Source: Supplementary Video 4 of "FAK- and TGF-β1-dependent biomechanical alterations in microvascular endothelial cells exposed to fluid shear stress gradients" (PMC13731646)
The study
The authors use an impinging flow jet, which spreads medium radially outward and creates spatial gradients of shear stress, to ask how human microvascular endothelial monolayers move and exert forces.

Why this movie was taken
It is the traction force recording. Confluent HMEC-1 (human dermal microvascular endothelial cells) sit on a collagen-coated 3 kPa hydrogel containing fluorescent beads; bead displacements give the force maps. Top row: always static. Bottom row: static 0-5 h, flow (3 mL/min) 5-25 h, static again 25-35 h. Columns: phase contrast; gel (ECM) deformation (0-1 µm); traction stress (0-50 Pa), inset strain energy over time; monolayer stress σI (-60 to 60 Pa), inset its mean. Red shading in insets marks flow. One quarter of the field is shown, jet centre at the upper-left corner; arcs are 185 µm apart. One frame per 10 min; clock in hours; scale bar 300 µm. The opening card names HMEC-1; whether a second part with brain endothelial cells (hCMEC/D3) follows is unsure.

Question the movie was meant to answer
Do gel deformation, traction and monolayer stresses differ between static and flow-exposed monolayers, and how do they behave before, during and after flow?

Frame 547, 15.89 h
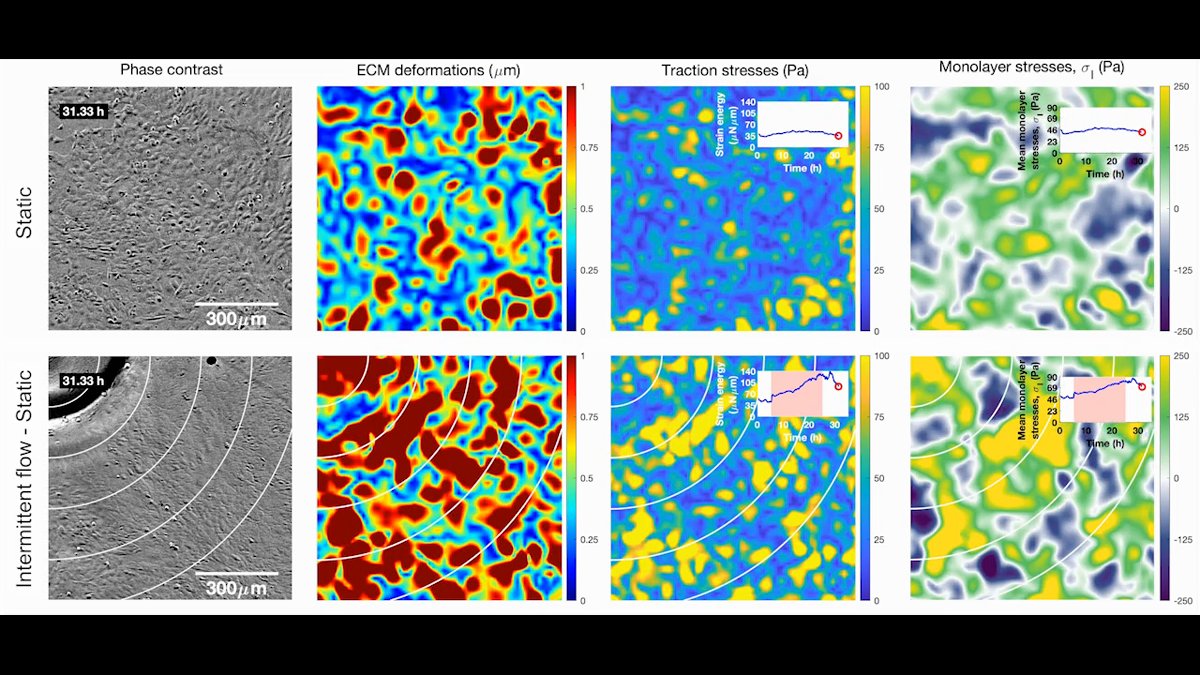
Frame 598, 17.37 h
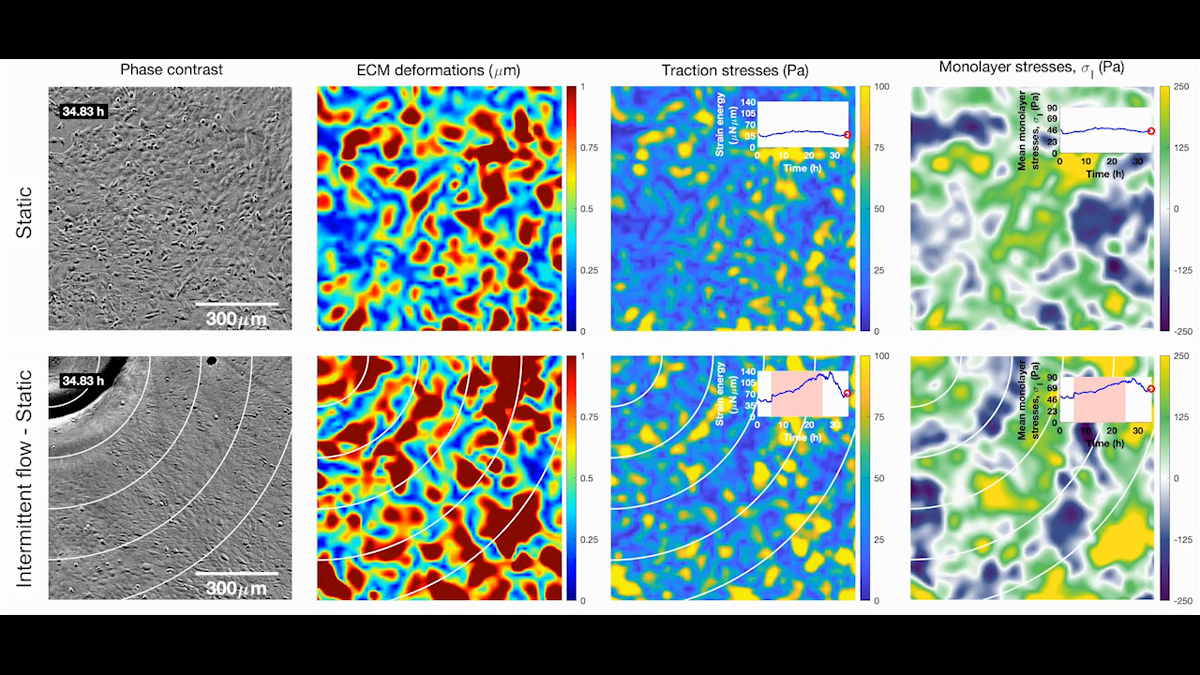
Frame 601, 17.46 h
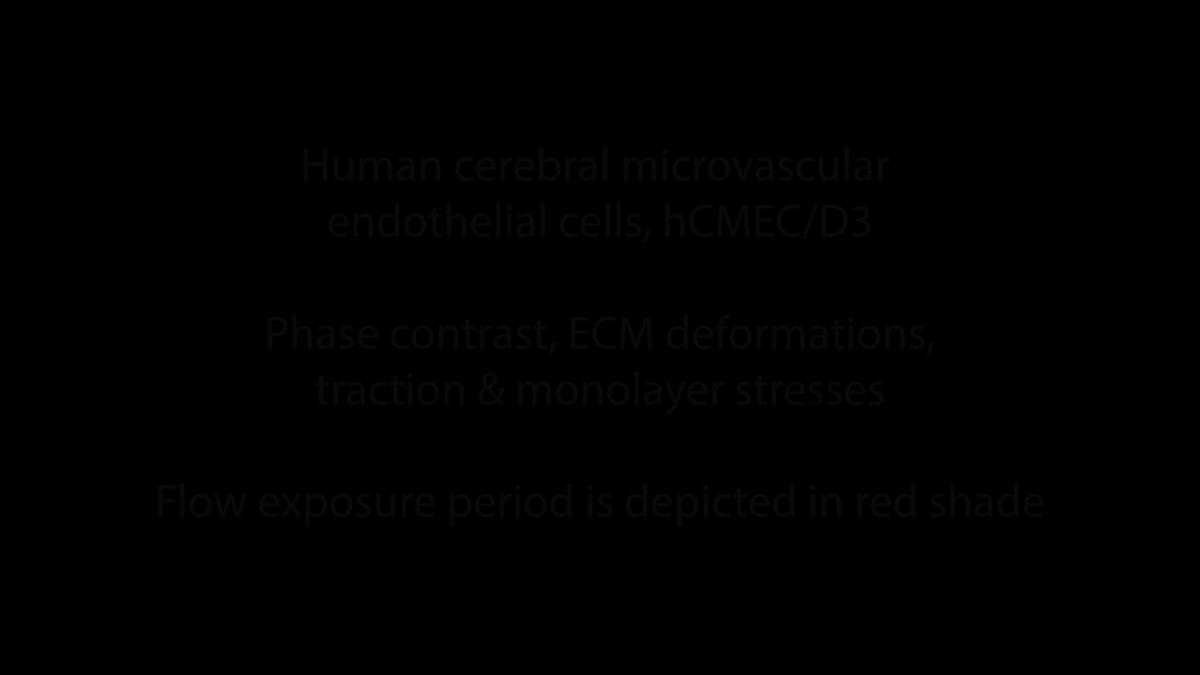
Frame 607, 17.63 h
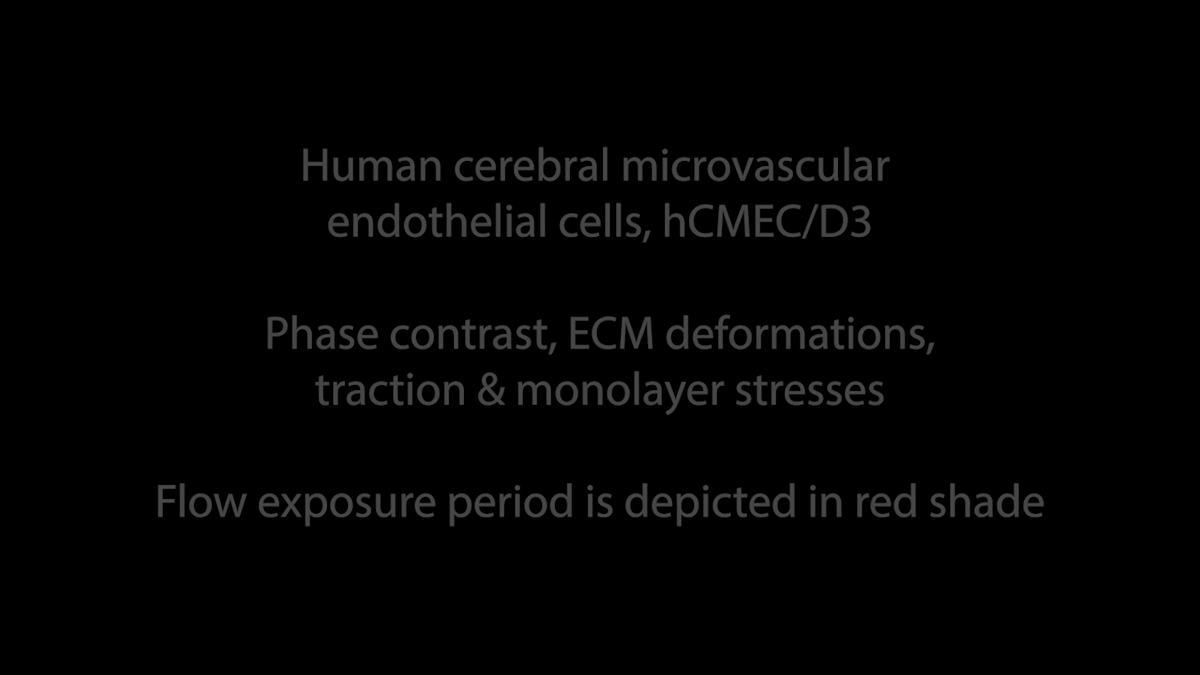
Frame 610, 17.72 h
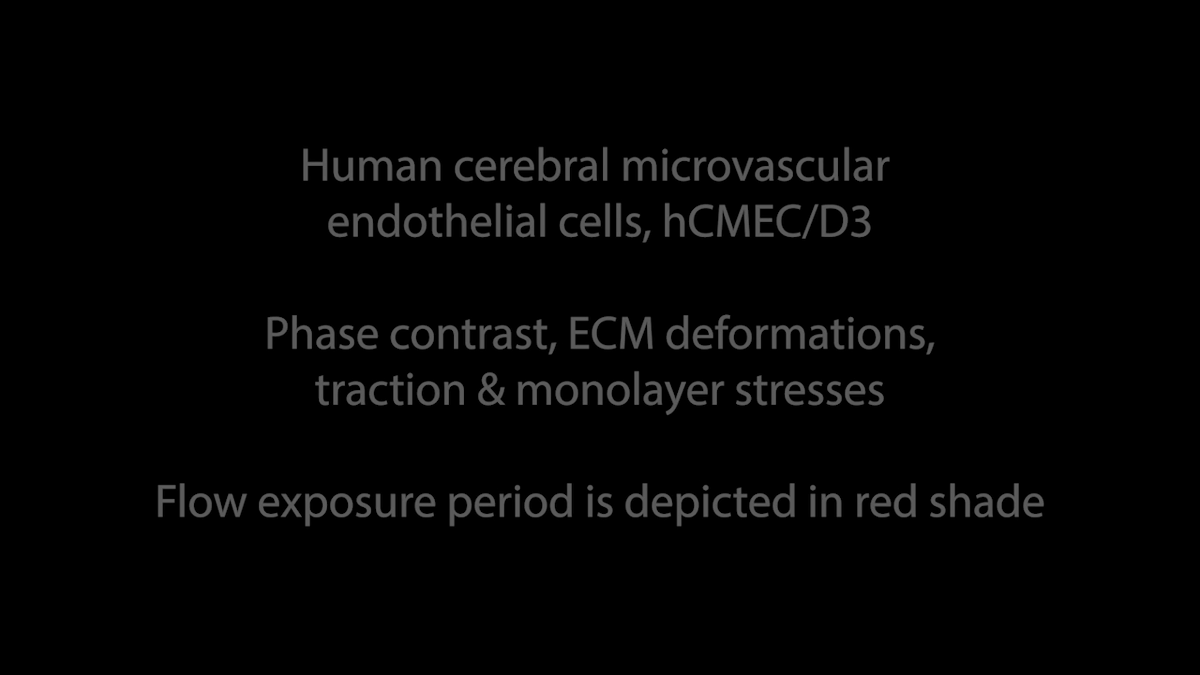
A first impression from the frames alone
Dermal endothelial force dips, rebounds to its highest value about 3 h after flow stops, then falls by more than half. Seen in the frames: strain energy is about 130 at 24-25 h, sags to about 116 by 27 h, rebounds to about 140 near 28 h without flow, then falls to about 58-60 by 33.5 h. Mean tension also peaks near 88 Pa. A passive release should only decay, so the rebound is the odd part. Inference: the dip may be loss of a flow-locked component (about 14 units, against a 20-unit step at onset), and the rebound an active off-response to losing shear, for example a RhoA/ROCK burst while reinforced fibres and adhesions persist. The notes add that a vehicle-treated sheet in another movie of the study also kept pulling for 5 h after flow. The static sheet declines after 25 h too, but far less in absolute terms.

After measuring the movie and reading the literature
Vessel-lining cells' pull peaks after flow stops
In one sheet of human skin vessel-lining cells, the pull on the gel peaked about 3 h after a 20 h flow had ended and then fell by more than half; a second untreated sheet also pulled hardest after flow stopped, but with a different time course, so a timed response to losing flow is not established.

The decisive test, aligning all HMEC-1 recordings to flow stop, could not be run: Fig. 4B, which averages about seven, was unavailable. No myosin or ROCK readout after flow was found, so mechanism is untested.

What is seen, in one sheet: strain energy was 131 late in flow, 114 at 27.0 h, 139 at 28.0 h and 59 at 33.3 h; mean tension peaked in the same frame at 84 Pa, not 88. Point noise is about 1 unit, and neither the 22% rebound nor the 13% sag has an equal during that sheet's flow phase.

The maps of the visible quarter support the parts unequally. The dip is not resolved there: squared deformation 0.97 (0.93-1.02), squared traction 1.03 (0.95-1.12). The rebound is: squared deformation rises 8% in 52 of 64 blocks, which none of 62 flow-phase windows matches, and the static sheet does not do it. This went against my first reading of regional wander. In traction the rise is weaker, 1.05 (0.99-1.11). The later fall is field-wide, 43 of 44 blocks. A second bump at 31.5 h, largely one patch, is absent from the inset.

The proposed explanation fares less well. The sag takes two hours, whereas flow onset gave a one-frame step, so loss of a flow-locked force is unlikely. The full time course repeats in 0 of 1 other untreated HMEC-1 sheet: Video 5 vehicle jumps from 6.9 to 8.4 between 20 and 50 min after flow stop and climbs to 9.3 by 29.5 h, with no collapse. Both untreated sheets (2 of 2) peak after flow; the brain sheet drops at once. A pump-change artefact is possible because the vehicle sheet steps up at both switches and the phase image shifts about 1 px, but a cell-free gel shows no jump at flow stop over a few minutes. The static sheet bumps at the same clock time by only 5%, uncorrelated.

The paper reports that HMEC-1 force outlasts flow for at least 10 h and plots its highest vehicle bar in the first 5 h after flow. A drop, brief bump and decay also appear in Supp. Fig. 8F under TGF-beta receptor inhibition, with a wide error band. The overshoot and late halving are not described in the passages read. Six searches found no comparable post-flow record.

Reading: genuine trace and rebound in one sheet. Delayed release with a sheet-specific excursion is most likely (about 50%); an off-response remains possible (about 28%).

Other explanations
1. Active off-response to losing shear (RhoA/ROCK burst): about 28%. FOR: rebound widespread and exceptional; Video 5 vehicle rises from 6.9 at 25.33 h to 8.4 at 25.83 h and 9.3 by 29.5 h; vehicle bars higher at 25-30 h than 20-24.8 h (about 7.3 against 6.2 by eye, wide spread, contrast not tested). AGAINST: lag 3 h here, 0.5 h there; no collapse within 5 h there; brain cells drop; no RhoA, ROCK or myosin measurement after flow. The ROCK part is wholly untested.
2. Imaging or handling disturbance at the pump change: about 12%. FOR: flow-sheet phase image shifts about 1 px at 5 and 25 h and sharpness declines after 25 h; vehicle steps up at both flow on and flow off, and the FAK-inhibited sheet rises briefly at flow off (7.3 to 7.9); the published control kymograph shows a brief loss of pattern similarity at both switches. AGAINST: Video 1 part B, without cells, includes flow stop: mean deformation stays near 0.01 um with no jump, though only for a few minutes; no image event at 27-28 h.
3. Shared bump in all wells: about 5%. Same clock times, but +5% against +22% and r = 0.03.
4. Loss of a 14-unit flow-locked part: about 5%. It should be a step at 25 h; it is not.

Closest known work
Nearest: PMC13731646 (source; opened). Same: HMEC-1 force outlasts flow. Left as new: only that the force can overshoot its flow-phase maximum and then fall by 58% in one sheet. 
PMC13535327 (opened; no match for cessation, removal or recovery): endothelial traction under laminar shear; no post-flow phase found. 
PMC9900979 (opened): endothelial traction and matrix composition; nothing on flow removal in the passages returned. 
PMC5477492 (search opening only): RhoA optogenetics raises traction; different stimulus. 
PMC6890669 (search opening only): HMEC-1 traction against stiffness. 
The source's reference 71 (brief low shear with long-lasting traction effects) was not found. Six searches found no endothelial traction time course after flow stop; that is a limited search.

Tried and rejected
Misread trace (marker and line agree; tension peaks in the same frame). Image jump at 27-28 h (drift and sharpness smooth; map similarity is lower between some points in both sheets, including 27.6 and 28.0 h, where my sampled points are 0.3-0.4 h apart, so it is not an event of the flow sheet). Fluctuation shared with the static sheet (r = 0.03). Step loss at 25 h. My first reading, that the rebound was only regional wander, was narrowed: the null test in a check went against it. Flow-induced gel motion: no jump at flow stop without cells.

